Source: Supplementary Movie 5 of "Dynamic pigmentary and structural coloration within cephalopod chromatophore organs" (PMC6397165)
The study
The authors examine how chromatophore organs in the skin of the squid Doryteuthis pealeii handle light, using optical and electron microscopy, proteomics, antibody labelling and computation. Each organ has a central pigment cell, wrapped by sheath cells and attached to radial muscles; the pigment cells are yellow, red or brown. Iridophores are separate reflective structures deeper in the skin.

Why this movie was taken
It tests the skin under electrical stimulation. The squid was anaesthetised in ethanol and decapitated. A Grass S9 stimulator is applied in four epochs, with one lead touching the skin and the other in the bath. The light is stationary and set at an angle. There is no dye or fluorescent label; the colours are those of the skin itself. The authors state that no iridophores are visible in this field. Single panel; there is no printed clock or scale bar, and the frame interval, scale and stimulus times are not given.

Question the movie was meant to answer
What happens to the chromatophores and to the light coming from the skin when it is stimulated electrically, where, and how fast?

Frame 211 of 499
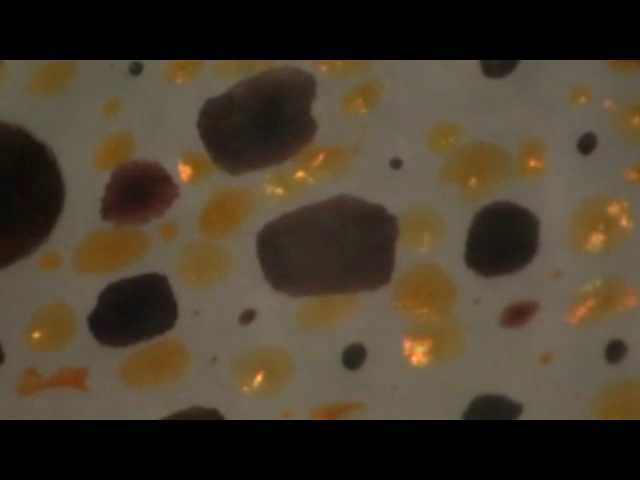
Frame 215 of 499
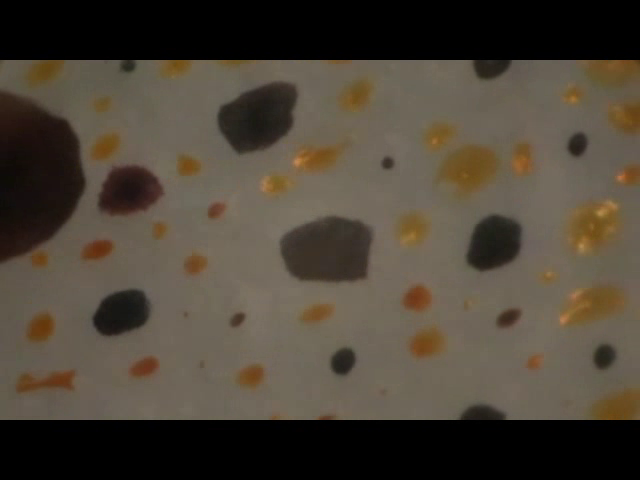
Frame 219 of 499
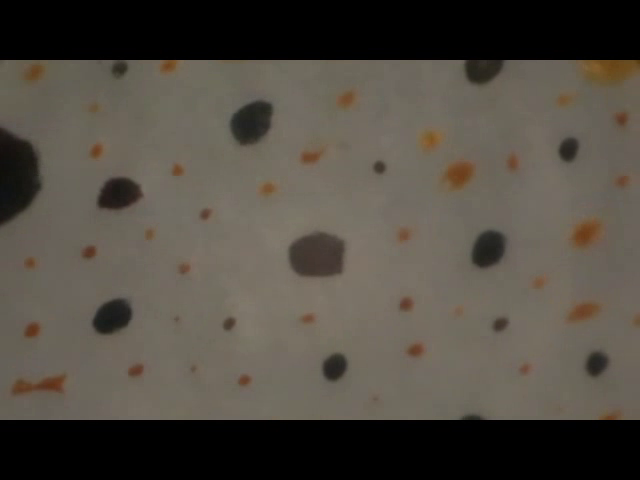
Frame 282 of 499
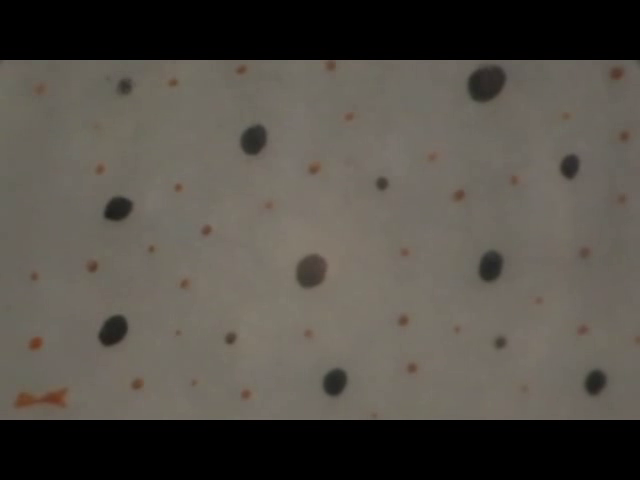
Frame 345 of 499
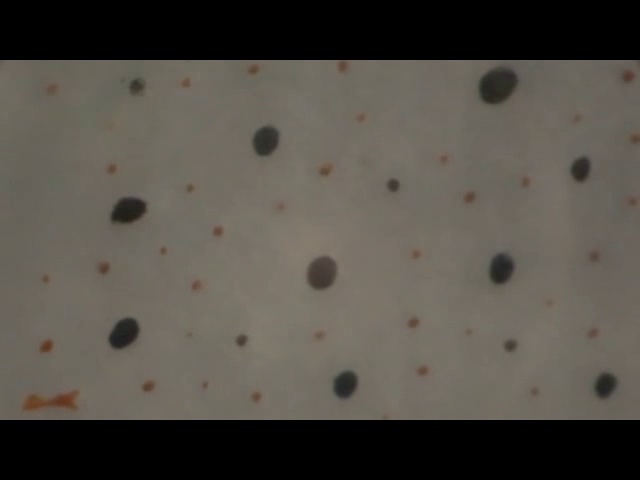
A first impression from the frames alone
Reflection collapses before the pigment sac closes. Seen: in all four responses bright flecks drop one or two frames before golden pigment area falls, and individual organs lose flecks while still broad. If reflection only needed an uncovered reflector, it should follow size equally on opening and closing. Inference: the reflector depends on muscle tension, membrane angle or layer spacing, so light return would report active pull and not spread area. A size versus reflection plot should form a loop. Established: sheath cells hold high-index protein, so they are a candidate. The view does not resolve them.

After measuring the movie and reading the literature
Squid skin glints die before cells close
In 33 of 33 cleanly tracked responses, yellow squid pigment organs glinted more while opening than while closing at the same size, and the glint was gone about a tenth of a second after full opening, with the disc still about two-thirds open.

What could not be tested comes first: muscle tension, a mechanically held organ, and several fixed light angles. The cause of the effect is therefore open. The movie shows one animal at one light angle.

Squid yellow chromatophores are elastic pigment bags pulled flat by radial muscles. In this movie each electrical stimulus opens them briefly and, under a fixed light, they glint. The first reader thought the glint fails before the pigment disc shrinks.

Following single golden organs, I found them brighter on opening than on closing at the same size in 33 of 33 clean traces, from about 15-18 organs. These were chosen by eye; three have tracking glitches, and the unselected pass, with brown cells and merged organs, gave 39 of 50. Glints begin at about 29% of peak area and are gone by about 68% on the way back, roughly 95 ms after peak. Other thresholds agree; weakly flecked golden organs show a smaller gap, 5 against 21 grey levels. The claim of 'all four responses' is too strong: the second has two clean traces, and its whole-field curve is partly reversed. One of the reader's three named organs is confirmed; the other two could not be scored cleanly.

So spread area alone does not set the light returned in these organs. Skin movement is the main rival, because the patch slides and stays displaced. Late organs glint while neighbours are dark, and in 41 of 51 position- and area-matched pairs the opening organ was brighter; nine pairs went the other way. Organ-level tilt is not excluded.

Organs go dark at a smaller size after a weaker opening in 8 of 8 comparisons, but not at a fixed fraction either. I favour a reflecting surface that is mirror-flat only while taut and slackens once the pull ends. This is inference. Reflection does not lead area on opening, so pull alone cannot explain it. Hue gave no sign of changing layer spacing, though Fig. 3 shows a hue sweep in one relaxing organ, and in Movie 2 that organ stays bright as it shrinks.

The paper, the nearest known work, says iridescence grows and shrinks in precise register with the pigment cell and cites this movie. At 30 frames per second the closing phase departs from that. It speculates that flattened sheath folds make the colour, which fits, but the parts read contain no opening/closing comparison, and searches found none.

The decisive test is to hold an organ open without muscle activity, and to repeat the cycle under diffuse or several fixed lights.

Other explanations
1. Whole-skin movement or tilt (0.15 as main cause). For: skin shifts up to about 25 px and stays displaced during closing; organ centres move a median 5.8 px from peak to loss. Against: in 41 of the 51 pairs within 6 px and similar area printed in a check (my count of a printout that was cut off; repeated frames of 8 organs; areas only within 35%), the opening organ was brighter per area; 9 pairs went the other way and 1 tied. The nine are mainly (198,407) and (103,437) at frames 308-309, just after peak. All 8 traces with centre movement under 3 px still lose reflection at a larger area than they gained it.
2. Organ-level tilt or doming by uneven release (0.25): not excluded at one light angle.
3. Layer-spacing change (0.1). For: Fig. 3 shows a hue sweep in one relaxing organ. Against: median fleck green/red difference about 0 here, though only flecked pixels count.
4. Measurement artefact or selection (0.08). Against: stable settings, smaller gap in controls. For: clean organs were chosen by eye, and the unselected count is 39/50.
5. Outline shape (0.05): eccentricity differs by a median -0.03, r = 0.12 with the brightness gap.
6. Covering by brown organs (0.03): most overlapped organs excluded, but (116,318) touches one.

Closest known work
PMC6397165 (opened) is nearest: same movie, same reflection, needs expansion and the right light angle, and suggests flattened sheath folds. It claims precise register. What is left as new is the opening/closing difference at equal area and the loss about 95 ms after peak.
PMC8250766 (opened, passages only): times area expansion and retraction in the same species; passages read have no reflection measurement.
PMC3069962, PMC12303566, PMC13345625 (not opened; abstract openings only): chromatophore area dynamics.
PMC8507434 and PMC9565707 (not opened; abstract openings only): loading-unloading hysteresis in artery and history-dependent film wrinkling, analogous mechanics.

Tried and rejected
Whole-field sums, which mix organs of different timing and reverse part of epoch 2. Unselected segmentation, 39/50 positive, with brown cells and merges. Eccentricity and hue as causes. Fleck-map correlation as proof of facets dimming in place: too variable. Whole-skin displacement as sole cause. Landmark edge sharpness varies with brown-cell opening in epochs 2 and 4 and was not decisive, but is steady in epoch 3, where the loop is 8/8. The summary line of a check was cut off and is not used. Six searches found no reflection-area loop.

